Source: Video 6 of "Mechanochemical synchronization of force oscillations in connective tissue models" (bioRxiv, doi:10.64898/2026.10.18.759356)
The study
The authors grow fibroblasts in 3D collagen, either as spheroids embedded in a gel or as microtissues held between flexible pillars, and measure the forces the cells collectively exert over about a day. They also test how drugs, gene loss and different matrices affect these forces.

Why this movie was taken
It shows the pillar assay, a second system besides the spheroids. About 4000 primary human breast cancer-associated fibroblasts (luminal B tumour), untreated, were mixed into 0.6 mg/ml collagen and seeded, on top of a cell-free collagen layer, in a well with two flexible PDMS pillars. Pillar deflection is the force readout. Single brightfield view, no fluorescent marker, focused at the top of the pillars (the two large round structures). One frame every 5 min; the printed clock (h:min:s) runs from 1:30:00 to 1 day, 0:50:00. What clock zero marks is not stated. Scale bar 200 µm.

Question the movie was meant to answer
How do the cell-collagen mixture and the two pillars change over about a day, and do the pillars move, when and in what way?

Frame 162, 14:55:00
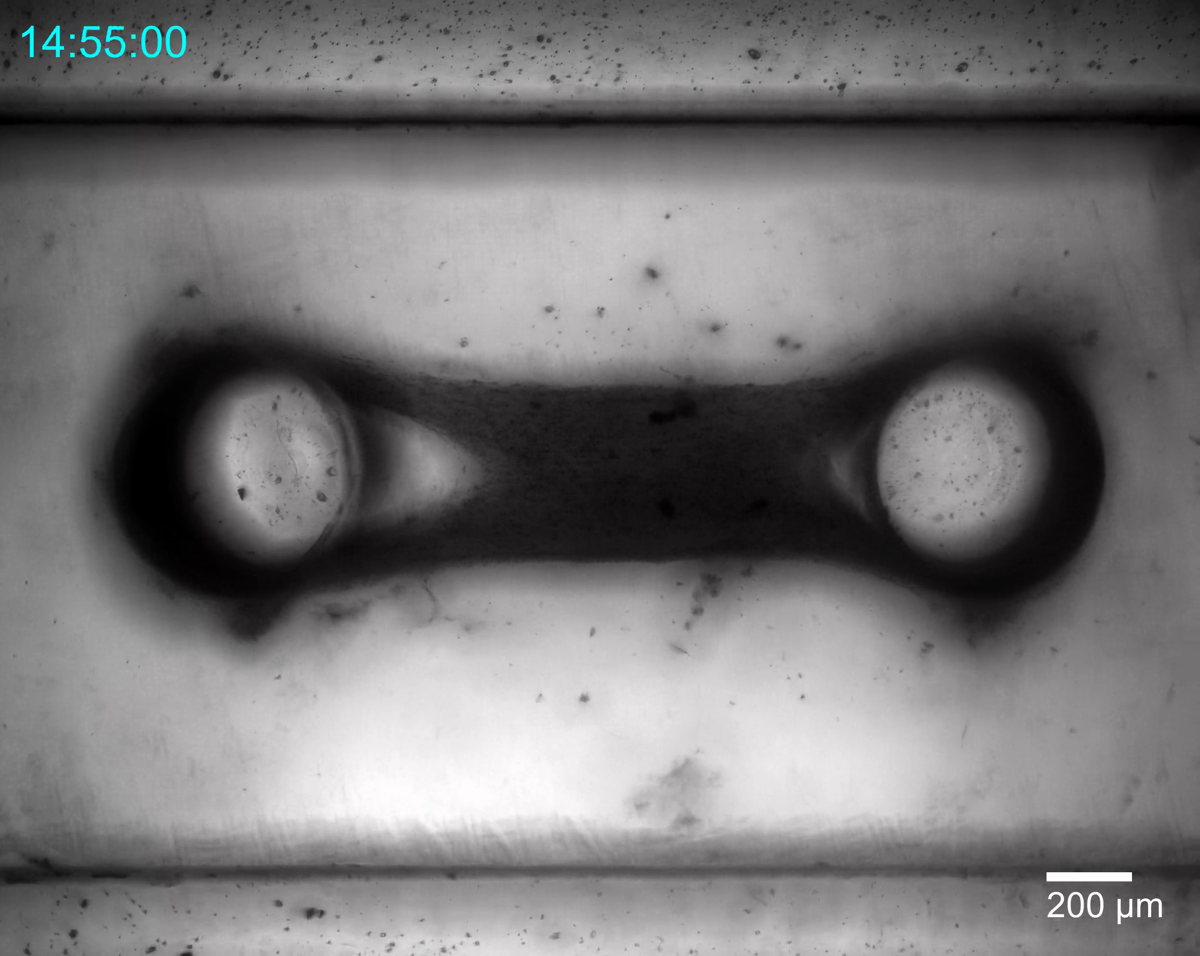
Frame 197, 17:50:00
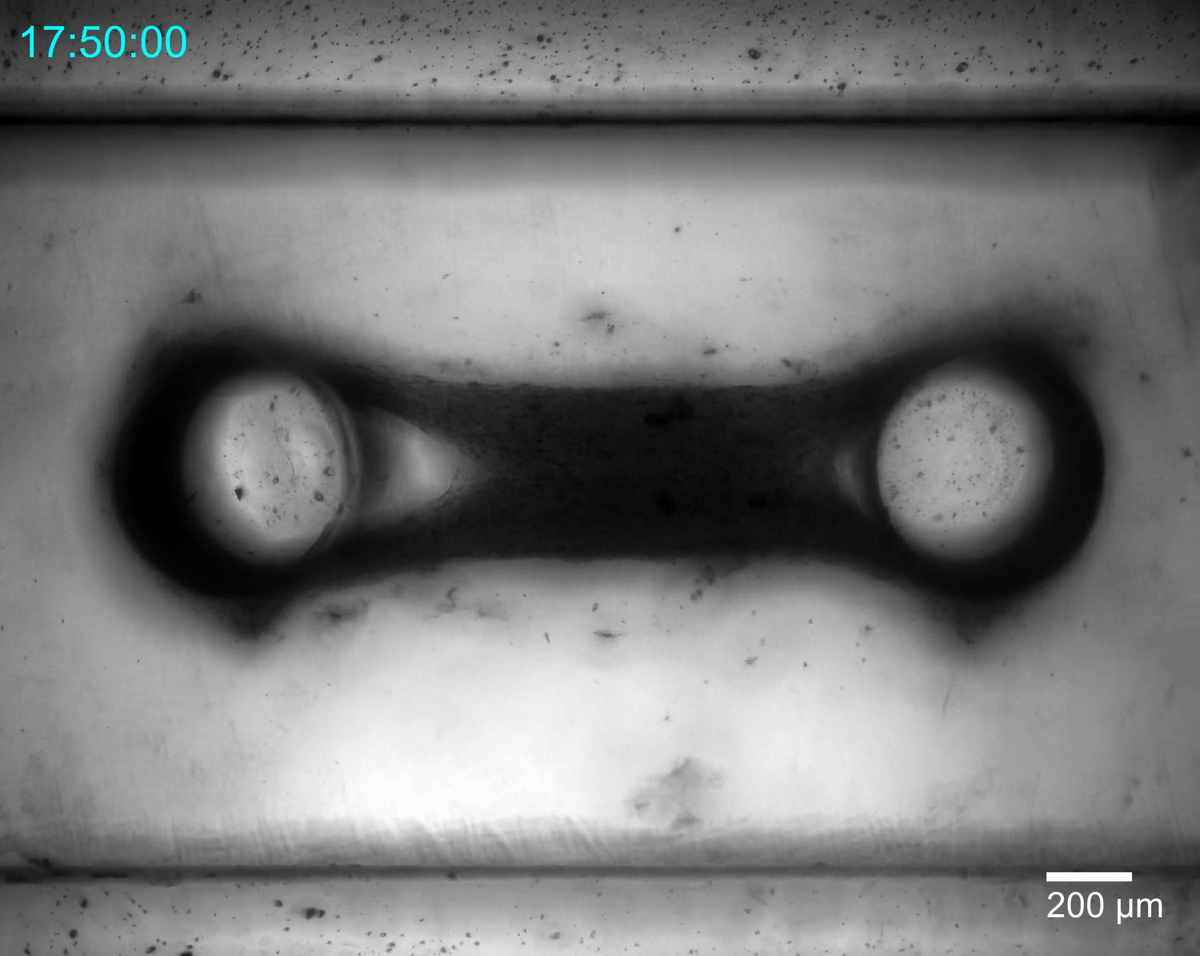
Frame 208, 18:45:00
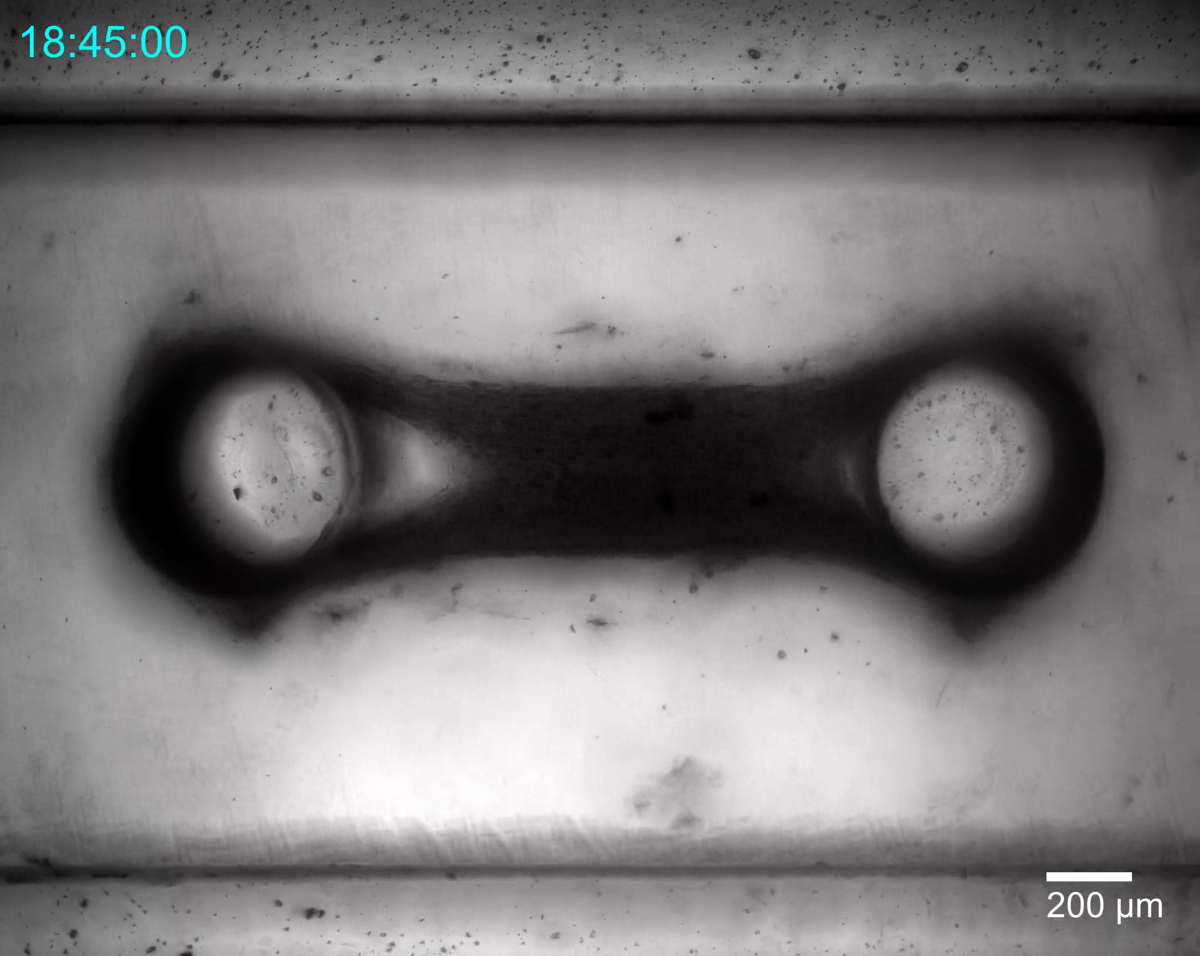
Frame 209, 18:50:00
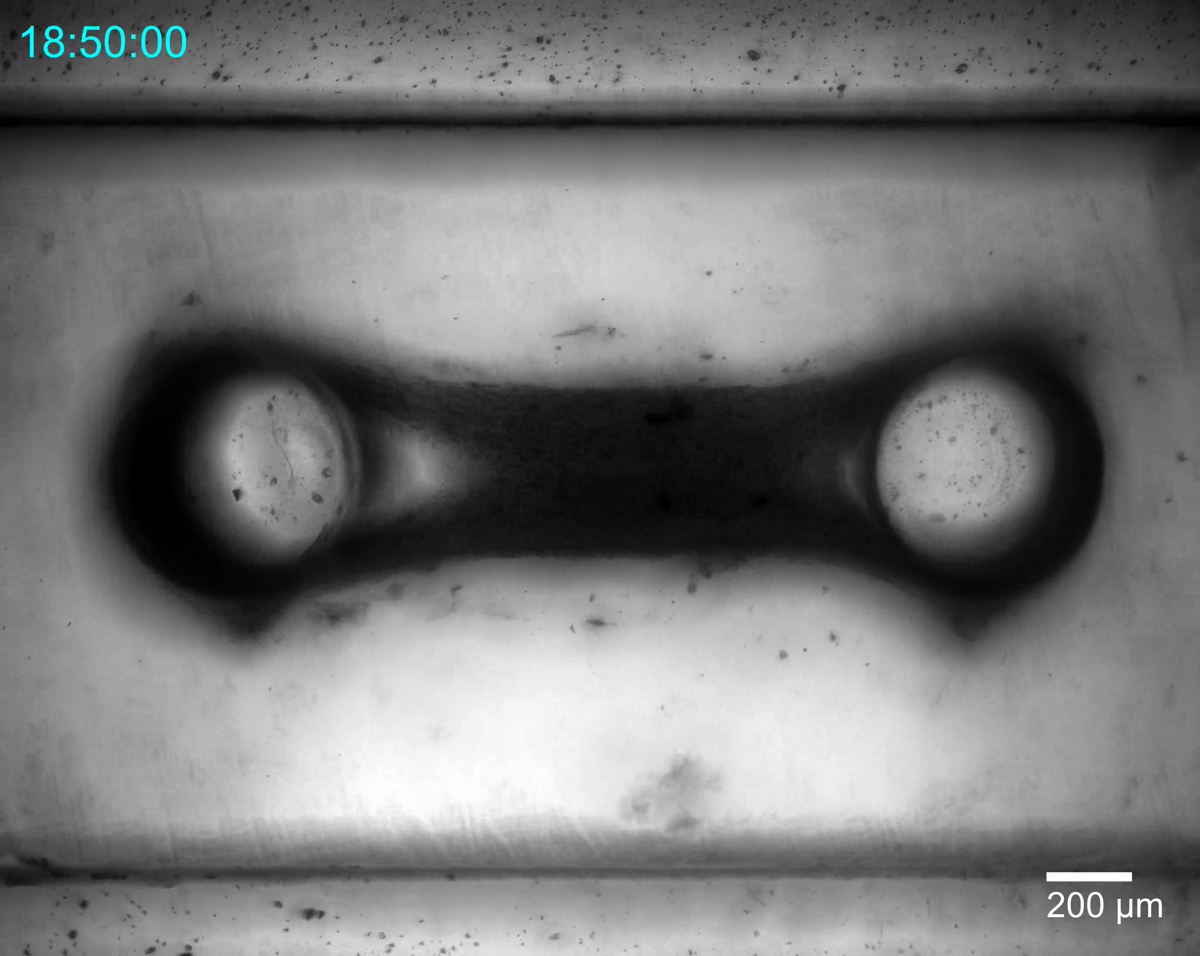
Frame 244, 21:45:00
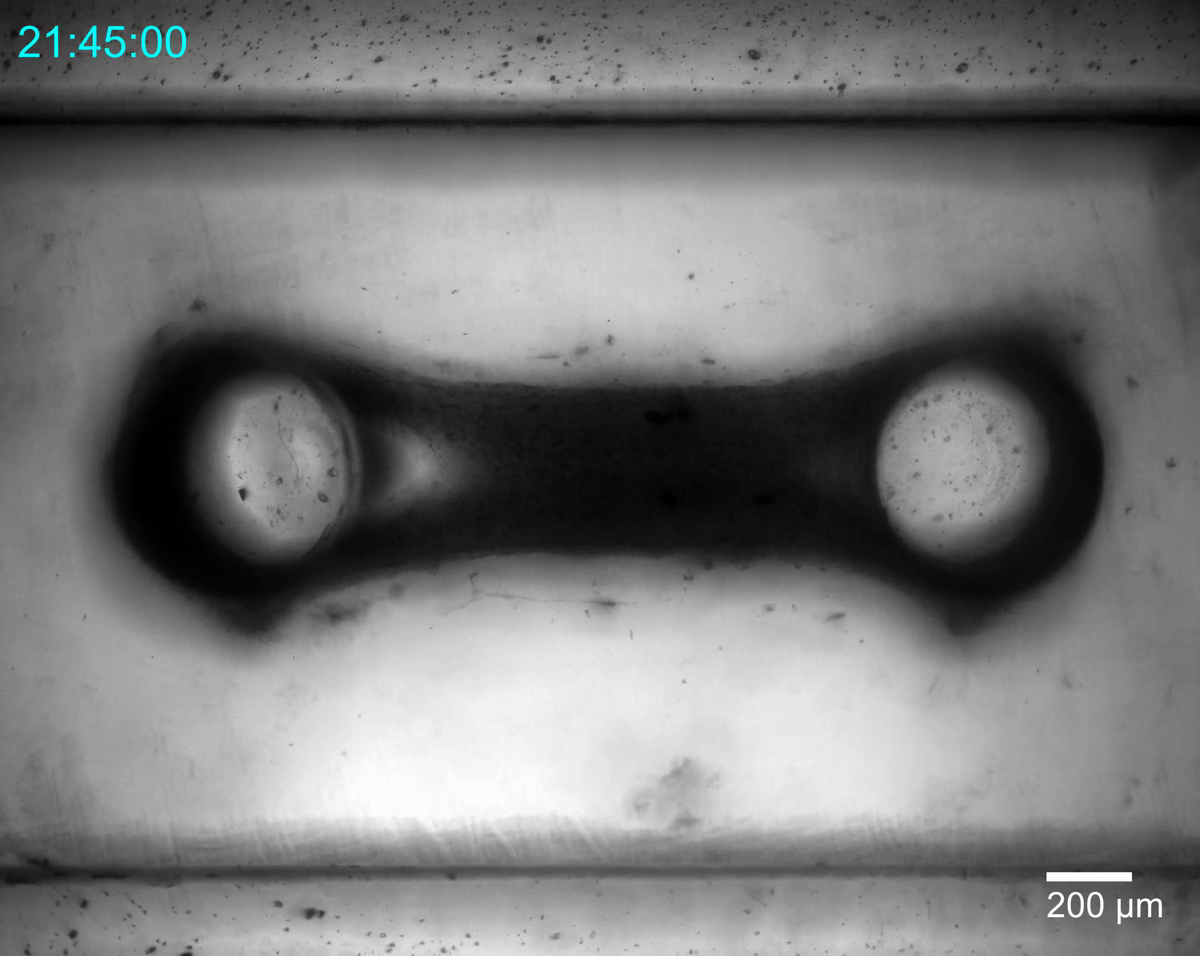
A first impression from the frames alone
Pulsing is seen only after the force plateau and may become more frequent and faster to recover. No joint outward release was noted during the roughly 10 h of bending. The first small one is at 13:30, followed by 15:20, 21:10, about 22:00, 23:45 and 24:15. Recovery takes 20-25 min at 15:20 but about 10 min at 23:45. This suggests that instability needs a high tension, a dense connected tissue or a matured contractile phenotype. With so few events the trend is weak, and a steep rising baseline could hide small early releases.

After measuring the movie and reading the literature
Pillar releases start late, but trend is unproven
In this one contracting strip of connective-tissue cells the two pillars show clear joint releases only from about 13.5 h, as the authors already state and plot, but the idea that releases become more frequent and recover faster is not supported: the two big releases recover about equally fast, and the later burst follows an image jolt that looks like a disturbance of the set-up.

Untested first: no available movie varies pillar stiffness or shows a second long pillar tissue, so cause cannot be decided, and the trend rests on one tissue.

Does this tissue pulse only once its force has levelled off, and does pulsing then speed up? The first half roughly holds and is already published; the second is not supported.

I tracked both pillar tops against the static well wall. The pillars bend together from about 2:15, reach 90% of plateau at 9.7 h and 95% at 11.1 h, and slowly relax after 14 h. Between 4.5 and 12 h no release crosses the threshold. A copy of the 13:30 release pasted into the rise is found 80 times out of 82, so events of that size were not hidden; at half size only 36 of 82 are found, and small correlated pauses at 5:25 and 6:15 remain unexplained. From 13:30 both pillars spring outward together (correlation 0.93-0.99). Before 18:50 there are four such events, two of them small, so this movie alone gives p~0.05 at best. Support comes from Fig 1e, where 3 of 3 microtissues dip clearly only late.

The trend: two large releases, 15:20 and 23:45, recover with time constants of 6.7±0.7 and 5.6±0.7 min, the later one less completely; two smaller late events recover within 10 min, two others hardly recover. Events become denser, 4 in 6.75 h then 8 in 4.95 h, p=0.08, but between lies an unreported disturbance. At 18:50 the walls jump 1.2 px, about a hundred times the usual step; both pillars pull in by about 4 px and then let go below baseline. That it was handling is inference.

The paper says of this movie that oscillations become visible after about 15 h. Fig 1e's light-blue curve matches my trace and stops before the disturbance. There, onset is at about 9-11 h in tissues whose forces differ roughly four-fold, which disfavours a fixed tension threshold (by eye); the strongest tissue dips while still rising, which weakens 'after the plateau'. One spheroid, SI Video 1, pulses all day from about the first hour on a steep rise, so a plateau is not required in that assay. Gradual coupling of dispersed cells is my preferred, untested cause.

A caution: in Fig 1e the deepest dips of 2 of 3 tissues share a plotted time, about 13.0 h, 15:20 here. If the curves share a clock, that release may reflect a common disturbance. Raw traces would decide.

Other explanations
(1) Steep baseline hides early pulses: excluded for events like 13:30 or larger (80/82), only weakly at half that size (36/82), not below about 1 µm. ~20% that small pulsing runs throughout; the early correlated pauses fit this, but frame-timing jitter fits as well (lag-1 -0.37 at 4.5-8 h).
(2) Outside trigger. At 18:50-19:25 a jolt is clear and likely caused that event (inference). For 15:20, walls are still at the event frame, but a 0.09 px wall step, the largest after 4.5 h outside the 18:50 disturbance, comes 20 min before, and in Fig 1e the deepest dips of 2 of 3 tissues fall at the same plotted time, about 13.0 h. Shared small kinks at about 3.1, 5.4 and 7.5 h (by eye) suggest one common clock. ~35% that 15:20 is environmental. Against: the third tissue lacks it; the strongest has four earlier dips of its own; a 0.09 px step is small. Not testable without raw traces.
(3) Stage drift or focus alone: rejected for ordinary events (walls move <0.1 px, opposite pillar directions).
(4) Absolute tension threshold: disfavoured by Fig 1e, ~10%; not tested by varying pillar stiffness.
(5) Slow pillar creep or detachment: does not explain fast elastic return, ~3%.

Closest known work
Nearest: the source preprint itself, PMC13738475 (read by DOI): late onset stated and plotted. Nearest other paper opened: PMC3653915 (passages): myofibroblast calcium oscillation frequency rises with substrate stiffness and, up to 2.0 mg/ml, collagen stiffness; same idea that tension tunes pulsing, but single cells, periods about 65-130 s, no onset in a pillar tissue. PMC12187822 (opened by keyword): pillar microtissues incl. colon CAFs under osmotic compression; no spontaneous-pulse passage found. PMC2764386 (search listing only, a check, not opened): force and cell dynamics in contracting collagen. Left as new: only a re-reading of Fig 1e (onset not set by absolute force; two coincident deepest dips) and the unreported 18:50 disturbance; neither is a tested result.

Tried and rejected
Tracking against a single late reference failed early (correlation 0.6-0.8), replaced by refreshed templates at two intervals that agree. Focus, brightness and magnification as source of residuals: correlations between -0.11 and 0.18. Faster recovery with age: not supported. Spliced or repeated frames: none evident; the one abrupt wall displacement after the first hours is 18:50. The 4:10 jump is a left-pillar step as the left tissue edge lets go, not a release (a check and the overview frames). Calling the rise-versus-plateau difference significant from this movie alone: rejected (p~0.05 with four events, ~0.22 with two).

